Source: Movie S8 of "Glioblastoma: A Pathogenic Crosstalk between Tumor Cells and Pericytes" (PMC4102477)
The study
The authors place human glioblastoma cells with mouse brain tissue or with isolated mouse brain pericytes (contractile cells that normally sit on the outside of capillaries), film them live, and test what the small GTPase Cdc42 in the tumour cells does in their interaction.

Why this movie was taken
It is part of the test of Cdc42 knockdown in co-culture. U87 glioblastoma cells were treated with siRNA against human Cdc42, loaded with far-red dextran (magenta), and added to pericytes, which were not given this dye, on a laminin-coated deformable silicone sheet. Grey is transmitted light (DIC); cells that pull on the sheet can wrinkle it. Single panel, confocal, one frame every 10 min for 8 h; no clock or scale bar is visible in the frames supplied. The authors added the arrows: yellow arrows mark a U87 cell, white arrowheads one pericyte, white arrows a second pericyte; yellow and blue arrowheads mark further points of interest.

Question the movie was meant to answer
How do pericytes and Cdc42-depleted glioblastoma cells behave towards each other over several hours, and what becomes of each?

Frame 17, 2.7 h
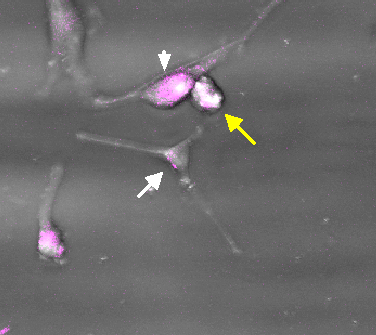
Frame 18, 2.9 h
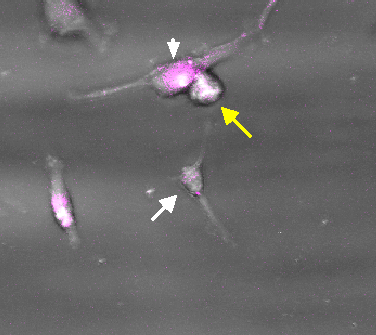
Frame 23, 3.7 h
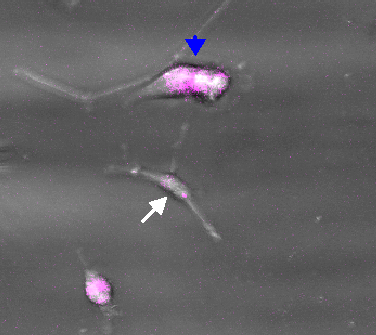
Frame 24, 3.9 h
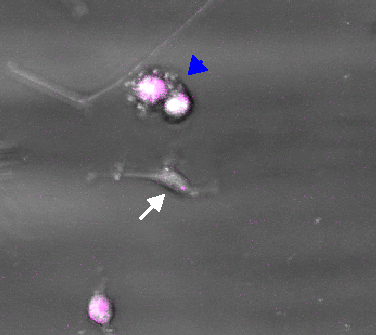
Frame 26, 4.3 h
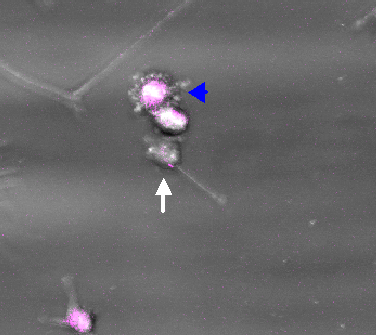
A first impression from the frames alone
Apparent envelopment is reversed within one imaging interval, with a bleb ring appearing at once. Seen: two bodies lose their cleft and share one smooth outline by 3.7 h, then lie as two rounded bodies at 3.9 h, one already ringed by blebs or fragments. Established: internalised cells can sometimes be released in entosis, and incomplete phagocytic cups can open again. Inference: this may be failed engulfment or cell release, and the abrupt separation may have injured one partner. Tight apposition without enclosure, undone by contraction, would look the same.

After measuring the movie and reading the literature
Apparent engulfment was contact; labelled engulfer then collapsed
In the one cell pair shown, two cells that seemed to share one outline for two frames showed no visible enclosure, then rounded up apart, and it was probably the labelled pericyte, not the tumour cell, that shrank into a dense ball amid blebs while the other cell spread out again.

This rests on one pair of cells. Enclosure, death, cell type and cause all need dyes, markers or optical sections that the file does not contain, so none of them is tested here.

The first reader saw two cells appear to become one and then part within one imaging interval, one suddenly ringed by blebs, and suggested failed engulfment or release of an engulfed cell. The shape change is real. In frames 22-23 the white-arrowhead cell and the yellow-arrow U87 cell segment as one object; at frame 24 they are two rounded bodies. A fixed speck moves about 2 px meanwhile, so this is not a stage jump. Enclosure is not seen. In 12 of 12 frames the centres lie 28-36 px apart, and a brightness dip, shallower but present, remains between them. The discs were placed by hand, and a brief open cup cannot be excluded. Close apposition is the simplest reading.

Which cell became ringed? Per unclipped pixel, the white-arrowhead cell before contact and the ringed body after it hold more dextran than their partner in 12 of 12 frames. Fig 4I agrees: at 300 min the white arrowhead marks the ringed area and the yellow arrow the body below. Against this, the two cells held similar dextran at the start, clipping is heavy, and displacement does not exclude a swap. I put identity at 0.75.

Afterwards the ringed body condenses, while the lower body flattens into a spindle. The stills in Fig 4I stop before this. If the labels hold, the attacker collapses and the target survives, which sits badly with a legend of envelopment and destruction. That the survivor ate the debris is not supported; its dextran does not rise lastingly.

Further evidence against a strong claim: automatic counts found no jump in puncta at frame 24, only a later rise, so the sudden ring rests on inspection. The 'pericyte' may itself be a dye-loaded U87 cell, making this the collapse of one tumour cell beside another. The separation repeats in 0 of 3 other movies opened, and none is a matched control.

Earlier, the yellow cell rounds and splits as in division. Cdc42 depletion is known to promote mitotic entosis in epithelial cells, and inner cells can leave, but no inner cell is visible here.

Conclusion: apposition rather than reversed engulfment. What is left as new is the fate of this single pair, which the paper's stills and legends do not show.

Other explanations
1. Partial phagocytic cup that reopened (0.15). For: single outline in 2 frames. Against: spacing not reduced, dip persists, no crescent seen. Not excluded without z.
2. Entosis with release (0.05). For: Cdc42 loss drives mitotic entosis in epithelia, and the yellow cell shows division-like rounding and splitting in frames 4-8. Against: no inner cell seen; one outline for only 2 frames.
3. Identities swapped between frames 23 and 24 (0.25; overlaps the others). For: the yellow cell blebs from frame 8; displacement does not exclude it; dextran equal at the start. Against: dextran ratio just before and after; Fig 4I labels.
4. Authors' reading: tumour cell enveloped, destroyed and its remnant taken up (0.15). For: dense ball over a spread cell at the end. Against: Fig 4I labels and tracking; holds only with rival 3.
5. Both are U87 cells, one dying (0.35, compatible with the best explanation). For: similar dextran at the start and no marker. Against: the authors' labelling and their explanation by an earlier meal.

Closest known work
Nearest: PMC4102477 (source, opened): same event, read as envelopment and destruction. Left as new: only the parting, the collapse of the body labelled as phagocyte, and the re-spreading of the body labelled as target, in one pair.
PMC5505699 (opened, passages): Cdc42 depletion increases mitotic rounding and drives entosis. Same: Cdc42 siRNA, rounded dividing cell against an adherent cell. Differs: epithelia, true internalisation.
PMC5624876 (opened, passages): inner cell exits in 4 of 13 MCF7 entoses. Same: parting after contact. Differs: proven cell-in-cell stages lasting hours.
PMC10177553 (opened, passages): review repeating that Cdc42 inhibition makes pericytes phagocytic; no attacker death in the passages found.
PMC6695441 (abstract only): normal cells can phagocytose.

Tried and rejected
Puncta counts to date the ring: no jump at frame 24. Phase correlation for drift: misled by cells and bands, replaced by a tracked speck. Total dextran per body: clipped, replaced by unclipped pixels. Displacement as identity test: indecisive. Ring against substrate: moved with the cell in frames 24-25 (correlation only 0.46), then within 4 px of the speck in 10 of the 12 intervals tested, but the ball itself also shifts only about 20 px relative to the speck over frames 24-44, so this does not separate debris from attached blebs. Debris uptake by the lower body: no dextran rise.

